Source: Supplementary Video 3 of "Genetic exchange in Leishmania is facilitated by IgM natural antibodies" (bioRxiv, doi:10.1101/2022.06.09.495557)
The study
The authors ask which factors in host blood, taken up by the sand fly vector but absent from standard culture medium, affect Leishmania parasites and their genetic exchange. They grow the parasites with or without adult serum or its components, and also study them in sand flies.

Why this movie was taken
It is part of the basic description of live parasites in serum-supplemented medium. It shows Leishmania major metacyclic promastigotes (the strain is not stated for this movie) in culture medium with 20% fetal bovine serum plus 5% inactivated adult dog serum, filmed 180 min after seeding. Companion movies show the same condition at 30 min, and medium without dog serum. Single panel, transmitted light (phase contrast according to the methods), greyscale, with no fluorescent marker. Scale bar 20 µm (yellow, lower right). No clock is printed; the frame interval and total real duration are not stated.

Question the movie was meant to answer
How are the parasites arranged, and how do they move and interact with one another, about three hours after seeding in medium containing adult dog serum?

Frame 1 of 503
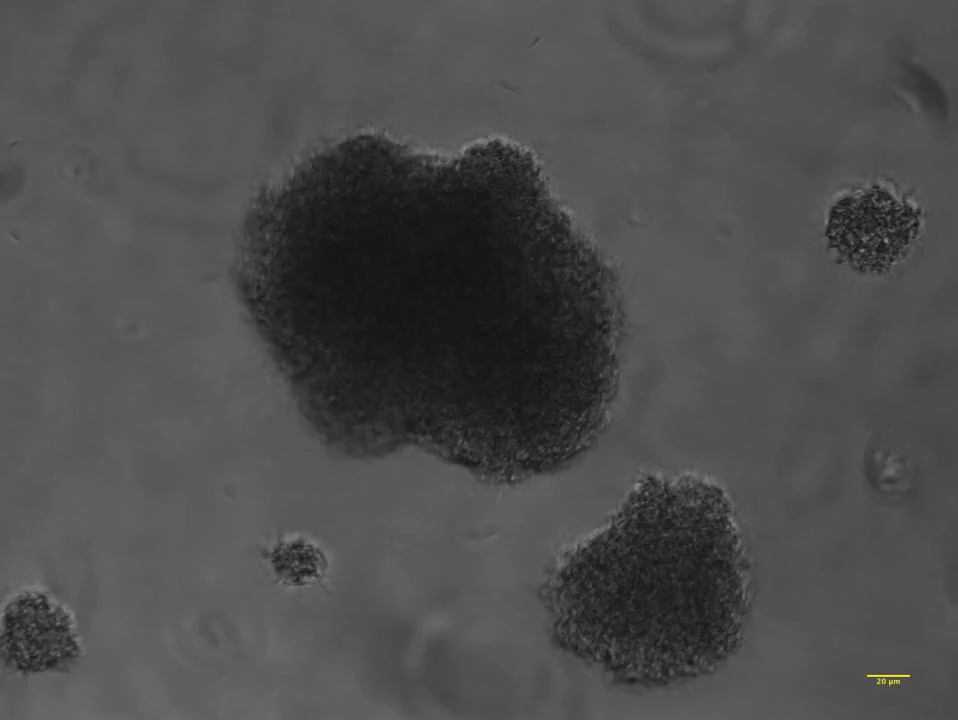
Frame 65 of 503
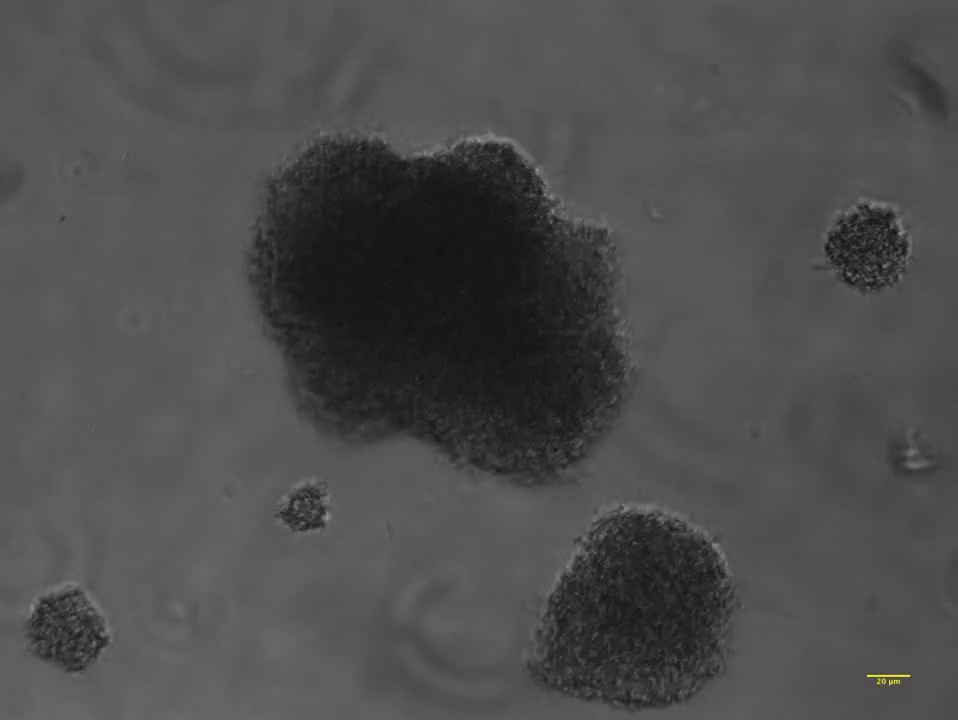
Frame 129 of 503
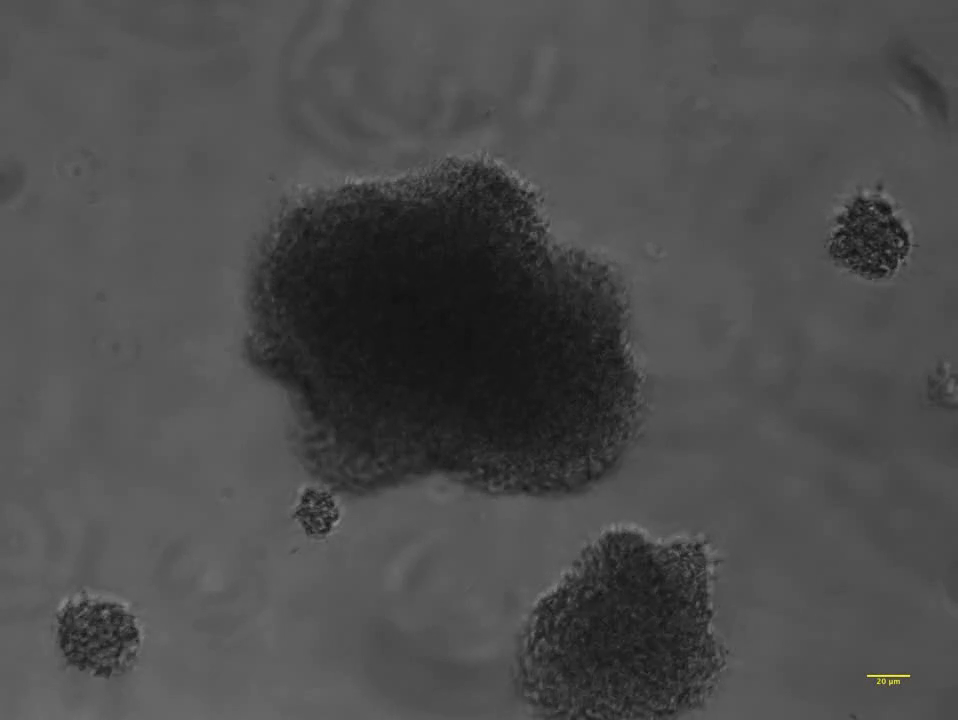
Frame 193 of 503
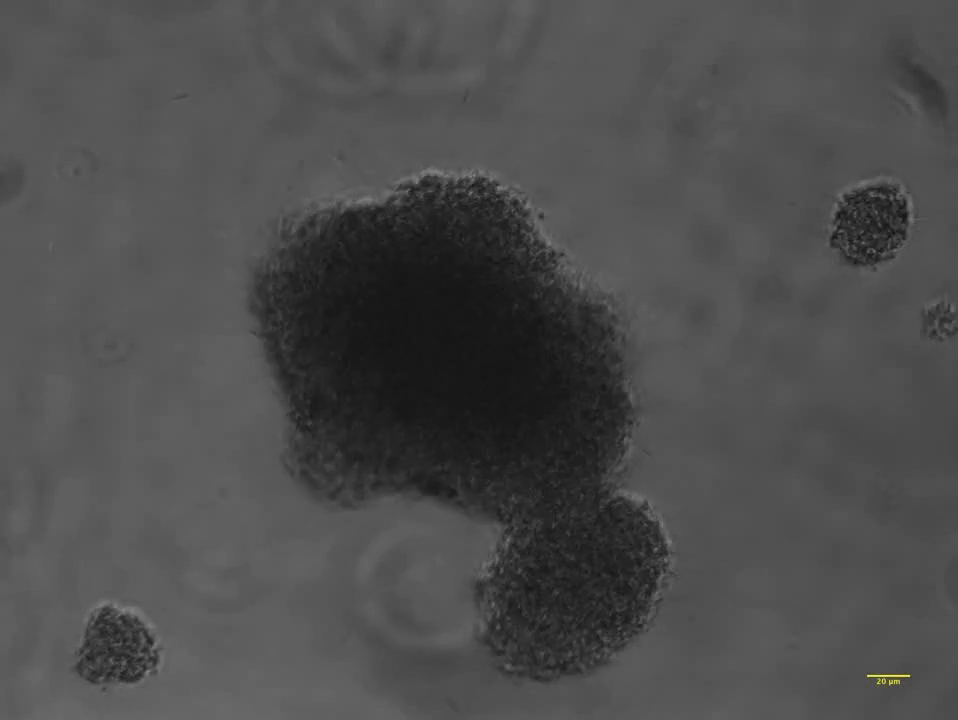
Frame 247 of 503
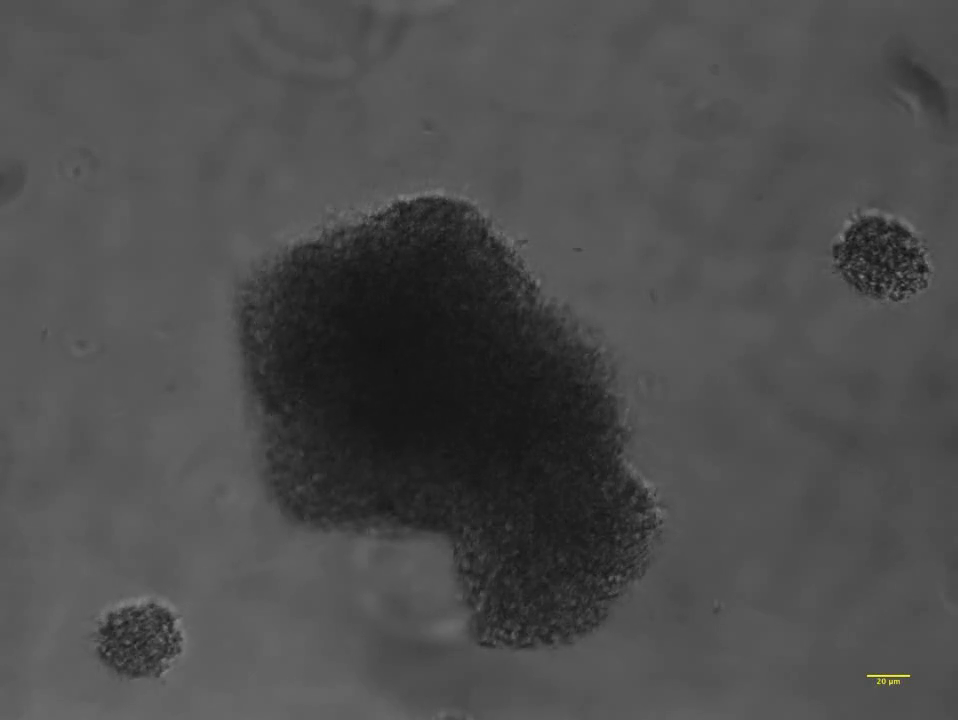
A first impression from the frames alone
Most satellites drift inward toward the largest clump, one almost without reversal. Frames: the lower-left clump moves inward in nearly every interval, about 70 µm before the shared shift near frame 420, and finally joins. The smallest clump, the second-largest and the cluster from below also end at the mass, and the right-hand clump edges inward late. The notes call this wandering, but persistent same-sense motion is not typical of a random walk. Inference: collective flagellar beating may draw fluid inward along the substrate, clumps may roll down a curved well floor, or convection may gather them. A counterexample is the blurred cluster near the right margin, which first drifts outward and then joins the right-hand clump.

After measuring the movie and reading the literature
Small parasite clumps drift steadily, not always inward
Six of seven tracked clumps of serum-bound Leishmania parasites in two movies drifted in a lasting direction, but only two of five trackable neighbours of the largest clump clearly moved toward it, so drawing-in from a distance is not supported and the cause of the drift is untested.

The tests that would show why these clumps move (beads, killed clumps, flow mapping, known vessel shape) cannot be run on this film. What follows separates motion that is seen from causes that are inferred.

Adult dog serum makes Leishmania major parasites stick into living clumps. About three hours after seeding, one very large clump sits among smaller ones, and the first reader saw most of them drift inward.

I tracked the clumps, leaving out frames 418-441, when clumps and mass shift together while dirt on the optics stays still. The lower-left clump travels about 67 µm before that shift, rightward in 24 of 29 intervals, and joins the mass at about frames 491-495. A random walk built from the right-hand clump's steps reaches that displacement with probability at most 0.0014. The smallest clump also heads inward.

But only these two of five trackable satellites clearly move inward. The second-largest moves sideways until a quick last step. The right-hand clump wanders; its gap grows from 208 to about 254 px and then partly returns, with weak inward motion late. The blurred cluster moves outward and joins that clump. In favour of convergence, four clumps do end at the mass.

In Video 2, same medium at 30 min, both clumps drift persistently and move apart, from 337 to 708 px. In Video 4, none of six satellites converges on a larger mass at 24 h, though that film uses purified IgM and older clumps. Video 1 gives only weak evidence of persistence. Video 6, without adult serum, shows no clumps.

Across Videos 2 and 3, six of seven tracked clumps drift persistently in differing directions. The simplest reading is that each clump is an active aggregate whose unbalanced flagella give it a lasting heading, and that clumps stick on meeting. Local flow or a sloping floor remains possible. A short-range pull is also possible: the lower-left clump's own speed rises within about 20 µm, but the mass moved too, and the second-largest clump stayed at that range for 155 frames.

The authors report that clumps keep fusing for 24 hours and that their parasites remain mobile; I found no tracking in the passages read. The nearest paper opened describes choanoflagellate colonies as aggregate random walkers. What is left as new is the measured drift of these clumps. Long-range recruitment is not supported.

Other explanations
1. Long-range inward flow made by the large clump (first reader): about 8-10%. For: 2 inward tracks, 4 joins, weak late inward motion of the right-hand clump. Against: second-largest clump tangential only 24 µm away; right-hand gap grows overall; blurred cluster outward; 0 of 6 in Video 4, an imperfect control (older clumps, purified IgM). Needed test, flow mapping with beads: not possible here.
2. Short-range capture within about 20 µm (near-field flow or flagellar contact), as an addition for the last steps: about 12%. For: lower-left own radial speed 1.54 px/frame at gap 45->16 px against 0.04-0.58 before; second-largest closes the last 14 px quickly. Against: mass also translated (+23 px x) and residual stage motion after 441 is not excluded; gap-closing speed rose only from 0.53 to 0.74 px/frame; the second-largest clump stayed at a 24-14 µm gap for 155 frames.
3. Curved floor, tilt or convection: about 20%. For: slow same-sense drift, converging lower-left and right-hand clumps, drifting out-of-focus objects in Video 1. Against: neighbours move in different directions. Not excluded, since vessel shape and local flow are unknown.
4. Stage drift or tracking artefact for the lower-left track before 418: under 3%; stage drift cannot change its separation from the right-hand clump.

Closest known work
Nearest opened: PMC7616083 (passages), colonial choanoflagellates as aggregate random walkers: same principle, adhered flagellates whose uncorrelated flagella sum to a colony trajectory; differs in small 3D swimming colonies without merging on a floor. Left as new: only the measured drift of IgM/serum-bound Leishmania clumps, with its cause untested.
Source preprint (passages): same clumps and fusion; no motion analysis found.
PMC7568532 (passages), Caulobacter rosettes: flagella-driven aggregates travel tens of µm and roll near a surface; differs in organism, size (radius about 4 µm) and single-motor drive.
PMC5814572 (passages), Janus-colloid clusters: motion fits randomly oriented drive, with merging; synthetic.
PMC10300678 (abstract only), squirmers near walls: theory relevant to rival 1.
The searches returned no paper measuring Leishmania clump drift or attraction; absence there is not proof.

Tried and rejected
Fixed dirt as stage reference: rejected, it does not move with the stage shift. Gap alone as a measure of satellite motion: rejected, the mass spreads and reshapes; own motion was split into radial and tangential parts. Mass centroid as reference: rejected, merging makes it jump. Lower-left gaps near frames 81-95 jump when the smallest clump enters the mass mask and were not used. Late Video 1 tracks swap identity and were not used. Post-441 lower-left acceleration not taken as proof of attraction, because the mass also moved. No absolute speed is given. Not run: flow mapping from free cells or specks, rolling analysis, persistence in Video 4; the call budget was spent.

